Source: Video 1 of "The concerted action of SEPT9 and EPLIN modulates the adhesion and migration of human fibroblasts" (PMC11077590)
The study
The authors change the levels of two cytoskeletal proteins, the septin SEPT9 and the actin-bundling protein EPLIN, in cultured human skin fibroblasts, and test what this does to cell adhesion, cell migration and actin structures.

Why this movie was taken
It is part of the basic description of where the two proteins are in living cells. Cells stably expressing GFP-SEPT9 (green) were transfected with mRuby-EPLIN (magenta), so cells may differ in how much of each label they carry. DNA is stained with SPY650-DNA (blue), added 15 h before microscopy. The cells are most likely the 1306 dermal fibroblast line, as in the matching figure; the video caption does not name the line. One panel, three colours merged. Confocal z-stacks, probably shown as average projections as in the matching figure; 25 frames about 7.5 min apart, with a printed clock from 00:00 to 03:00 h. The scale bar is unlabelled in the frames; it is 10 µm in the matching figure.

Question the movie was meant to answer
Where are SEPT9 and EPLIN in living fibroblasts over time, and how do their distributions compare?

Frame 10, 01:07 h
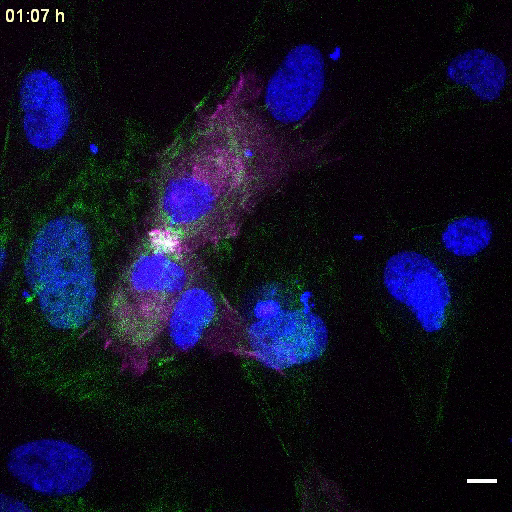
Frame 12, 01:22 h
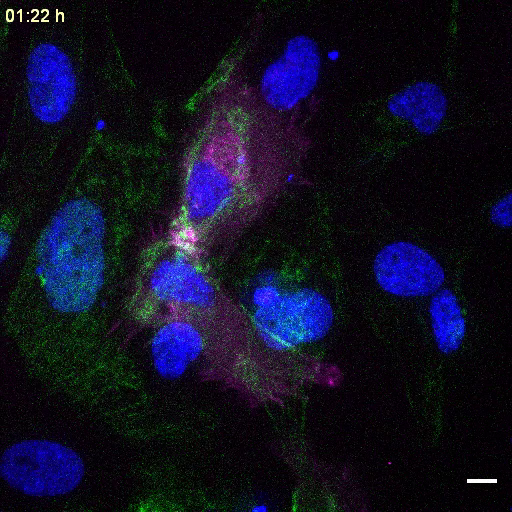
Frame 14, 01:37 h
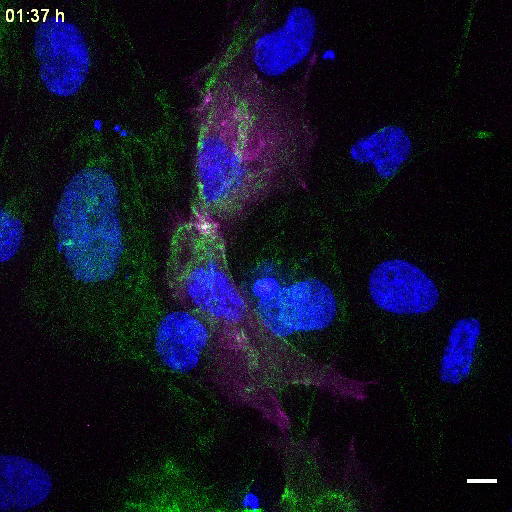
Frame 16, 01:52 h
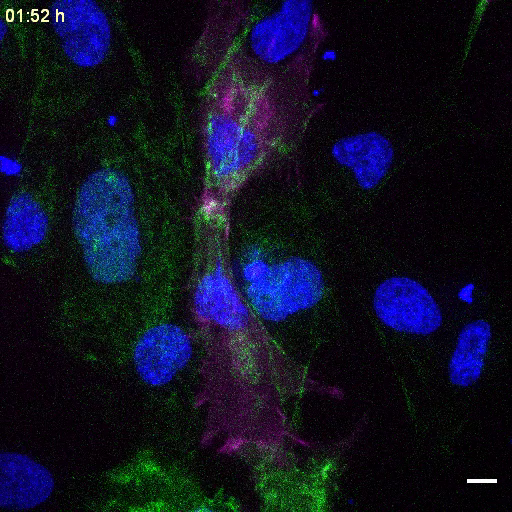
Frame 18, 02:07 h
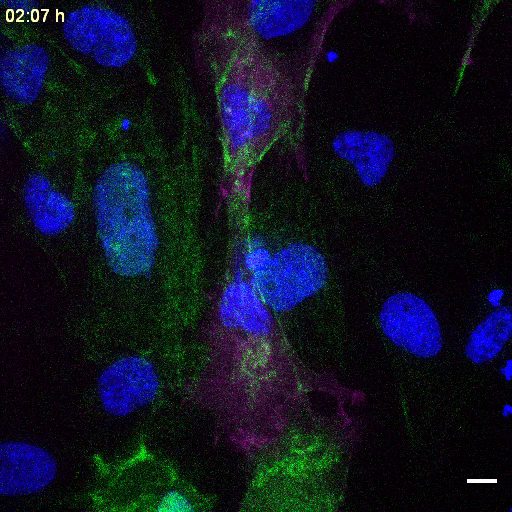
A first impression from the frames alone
SEPT9 loops form in both daughters at about the same time, are poor in EPLIN, and may follow microtubules rather than actin bundles. Seen: from about 01:07 h both daughters form curved SEPT9 strands or loops that point at the bridge and pass round the nucleus. They persist as near-parallel strands in the tail, tether and over the sister's nucleus. EPLIN is weak or diffuse on them, although it overlaps SEPT9 strongly on mitotic edges and at the division site. Known: septins, including SEPT9 isoforms, can bind microtubules as well as actin and membrane. Inference: my notes read these strands as actin bundles, but an actin cross-linker should then mark them too. A post-mitotic switch of SEPT9 from the actin cortex to microtubule bundles running to the bridge would explain the convergence, the timing and the missing EPLIN. EPLIN-poor actin, such as perinuclear cap fibres, or curved membrane remain alternatives.

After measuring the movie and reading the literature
Septin loops form around nuclei after cell division
In the one dividing human skin cell filmed, about half an hour after it pinched in two, the cytoskeletal protein SEPT9 formed curved bundles in both daughter cells that start at the connecting bridge and carry little of its partner EPLIN; what they lie on (microtubules, actin or membrane) was not tested.

What these loops lie on cannot be tested here: the movie has no tubulin or actin label and no drug, and it holds one division. What is seen is as follows.

Before division SEPT9 and EPLIN outline the same cell edge; after furrowing they meet in a bright spot at the bridge. SEPT9 is diffuse in both daughters at 00:45-00:52, a faint arc appears at 01:00, and from 01:07 both daughters (2 of 2) hold curved bundles that begin at the bridge. The upper loop, about 75 um long, encloses the nucleus and an EPLIN-bright patch beyond it. The lower daughter forms a hairpin, turning about 180 degrees, between bridge and nucleus. By 01:45-01:52 they have straightened into strands that run on into the tether. By eye the daughters start within a frame or two of each other; ridge strength shows no clear step.

The loops are poor in EPLIN, not free of it. EPLIN excess per SEPT9 excess is 0.01-0.22 in 8 of 8 loop traces against 0.65-1.10 in 4 of 4 mitotic-edge traces. Yet 4 of 6 upper traces exceed a displaced-curve null and all six lie above the 0.07-0.09 seen in EPLIN-poor neighbours; the two lower traces do not exceed the null. EPLIN contrast outside the bridge was also low at 00:45-01:00, before clear loops, so its fall is not timed to them.

By inference I favour microtubules (about 55 %). In HeLa cells another septin moves onto putative microtubules of the bridge about 30 minutes after ingression, and daughters later carry sinuous perinuclear septin fibres. The paper draws its SEPT9 as isoform i1, which takes septins to bundled perinuclear microtubules; a review already proposed such a transfer. The first reader's main argument, that actin bundles should carry EPLIN, is weak: some interior actin fibres here look EPLIN-poor even with extra EPLIN, circular actin bundles occur with extra SEPT9 and reduced EPLIN, and GFP-SEPT9 normally lies on stress fibres. Contracting actin arcs remain a serious rival (about 33 %).

The source paper prints the loops in Figure 1A but discusses only the furrow, septin fibres and protrusions. Its other movies lack SEPT9 and showed no usable division, so repetition is untested. This is a single fibroblast, SEPT9 example of a known late-division septin rearrangement; what is left as new is the low EPLIN on loops while the bridge is intact.

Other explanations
A) EPLIN-poor actomyosin arcs or perinuclear fibres, about 33 %. For: GFP-SEPT9 marks actin fibres here; circular actin bundles occur with GFP-SEPT9 overexpression plus EPLIN knock-down; the upper loop narrows and straightens into strands, as contracting arcs would; small EPLIN excess on upper traces. Against: does not by itself explain convergence on the bridge or the hairpin beside it.
B) Membrane curvature or edge of the thick cell body, about 10 %. For: EPLIN, a rough proxy for thickness, is often unequal on the two sides of the upper loop (for example 63 vs 41 at f13), so parts lie on a slope. Against: SEPT9 is a peak with both flanks lower, not a step, and later strands cross the interior.
C) Bleed-through, drift, focus or projection making an apparent loop, about 2 %. Against: the two channels differ and the structure persists over many frames.
D) GFP-SEPT9 overexpression artefact (may act with any of the above): not excluded. EGFP-SEPT6 from its endogenous promoter gives similar fibres in HeLa, which lowers it.

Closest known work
Nearest: PMC12886786 (opened; HeLa, Nat Commun 2026): EGFP-SEPT6 moves from furrow cortex onto 'putative microtubules' in the bridge about 30 min after ingression, and after abscission daughters show 'perinuclear, sinuous septin fibers that likely derived from the ICB'. Same: sequence, timing, form. Left as new: SEPT9 in a fibroblast, loops already present while the bridge is intact, and the comparison with EPLIN, all in 1 division.
PMC13174562 (opened; preprint): GFP-SEPT9_i1 makes thick bundles on perinuclear microtubules and fine fibres on stress fibres; GSK3 phosphorylation switches them. Same isoform and look; no division in the passages read.
PMC6342940 (opened): with SEPT9_i1, not i3, septins move partly to bundled perinuclear microtubules. Interphase.
PMC8600141 (opened; review): proposes that septins leave cortical actin for bridge microtubules as Cdc42 activity drops in telophase - the first reader's switch.
PMC4133155 (opened): SEPT7-null fibroblasts have hyperstable microtubules and stalled abscission; no such loops in passages read.
PMC3909275 (abstract only): septin filaments in bridge elongation and maturation.
PMC13689686 (abstract only): SEPT9 filaments align with perinuclear actomyosin cables - supports the actin rival.

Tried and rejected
Bleed-through as the cause of the loops: rejected, red is nearly flat where green peaks. Complete absence of EPLIN: rejected, 4 of 6 upper traces exceed the null. A sharp onset from ridge energy: not found. EPLIN lost exactly when loops form: not supported, contrast was already low at f7-9. 'EPLIN-poor therefore not actin': rejected as an argument. Ridge ratio in the box over left neighbours at f10 (0.31) discarded because the box touches the dividing cell. SiR-actin movies as a control for actin loops after division: no usable division. The first null test returned no output and was rewritten.

